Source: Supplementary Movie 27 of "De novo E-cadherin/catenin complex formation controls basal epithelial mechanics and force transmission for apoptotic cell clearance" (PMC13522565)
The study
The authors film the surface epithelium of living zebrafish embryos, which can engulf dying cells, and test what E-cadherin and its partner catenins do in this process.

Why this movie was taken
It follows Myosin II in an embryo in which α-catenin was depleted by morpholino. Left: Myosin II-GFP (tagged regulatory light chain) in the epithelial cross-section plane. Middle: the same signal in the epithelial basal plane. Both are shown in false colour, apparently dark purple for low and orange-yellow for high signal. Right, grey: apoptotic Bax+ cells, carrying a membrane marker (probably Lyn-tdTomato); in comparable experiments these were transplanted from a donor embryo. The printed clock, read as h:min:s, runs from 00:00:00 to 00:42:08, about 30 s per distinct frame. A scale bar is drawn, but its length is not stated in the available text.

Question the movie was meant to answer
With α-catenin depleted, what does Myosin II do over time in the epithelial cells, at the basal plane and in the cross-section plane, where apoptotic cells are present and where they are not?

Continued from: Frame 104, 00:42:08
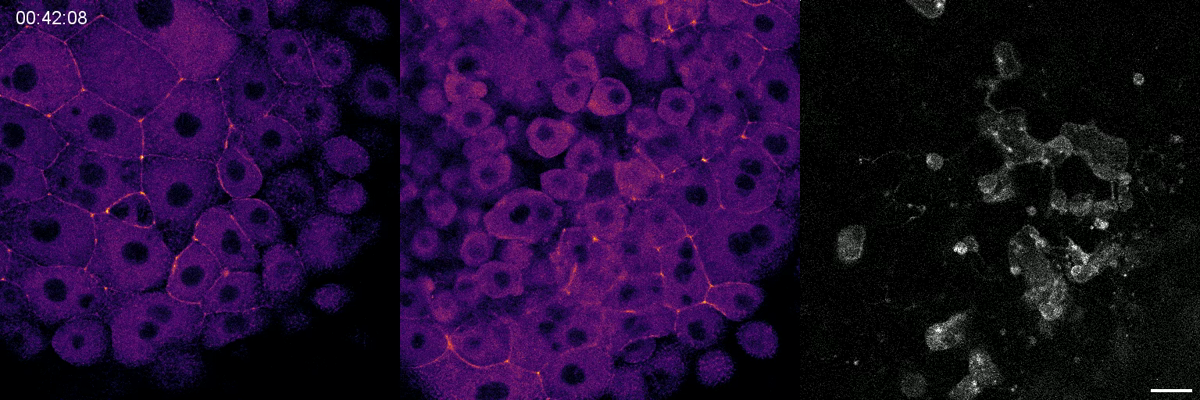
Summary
The zebrafish surface epithelium is held together by junctions on which Myosin II pulls, and its basal cortex can meet dying cells below. Here, with α-catenin depleted, a thin, beaded junctional Myosin II network persisted throughout, while basal Myosin II came and went within minutes. Much of it was cell division: furrow bands crossed cells at 00:00:00, 00:04:12, 00:15:48, 00:35:48 and 00:36:52, each followed by two daughters and often by a Myosin II star, arcs or bar at their new contact. One Myosin II rim matched a corpse. It began around a compact Bax+ lobe at about 00:24:13, closed from 00:26:51 to 00:27:54 and collapsed as the body vanished at 00:28:26, probably engulfed. A mesh beside the corpse cluster (00:37:55) never enclosed anything. Meanwhile most Bax+ cells stayed free: they blebbed, stretched into tethered chains and broke into rounded bodies, through residual contractility, pushing by unlabelled deep cells, or both.

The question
The movie answers partly. Without α-catenin, epithelial Myosin II still assembles basally, but mostly at division sites and cell contacts, not at corpses. On average, Myosin II at corpse borders was no brighter than nearby (median ratio 0.99); the ringed lobe was the outlier, reaching almost 1.5. Accumulations near corpses at 00:04:12–00:16:19 and 00:37:55 did not enclose them, and the first fits division. In the cross-section plane, junctional Myosin II kept its contrast while all GFP dimmed by about 40%, probably by bleaching. In the paper's control Myosin II movie, junctions look thicker, basal patches more frequent (bright Myosin II covers about 2–4% of the basal plane, against 1–2% here), and several epithelial cells hold dark round vesicles, probably engulfed corpses, which are scarce here. That suggests weaker recruitment and less uptake, but it compares single embryos with different display settings and corpse loads. Without an epithelial membrane marker or full depth series, the effect on recruitment and uptake stays unproven.

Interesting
One large epithelial cell with paired nuclei loses both at once between 00:38:58 and 00:39:30, so it is probably binucleate and entering mitosis; fairly sure. Binucleate cells in this layer can arise from failed cytokinesis and still divide in rab25 mutants (PMC8034978). Three other cells furrowed about seven minutes after losing their nuclei, just beyond what remains of this movie. Histone and membrane markers, counted in control and depleted embryos, would show whether α-catenin matters.

Corpses repeatedly arch around dark round spaces while their tethers stretch (00:14:13, 00:20:32, 00:42:08), and the one body that was probably engulfed was a small lobe shed 25 minutes earlier. Motile deep cells may tear corpses into pieces small enough to engulf; fairly sure of the deformation, unsure of its cause. Label deep cells, then block contractility separately in deep cells and Bax+ cells.

A small triangular epithelial face with bright Myosin II vertices lies directly above a large rounded cell with paired dark nuclei in the basal plane, throughout the movie. They may be one bottle-shaped cell with a constricted apex, perhaps stalled while leaving the sheet. This is tentative; a membrane-labelled depth series, with laser cuts at its junctions, would test it.

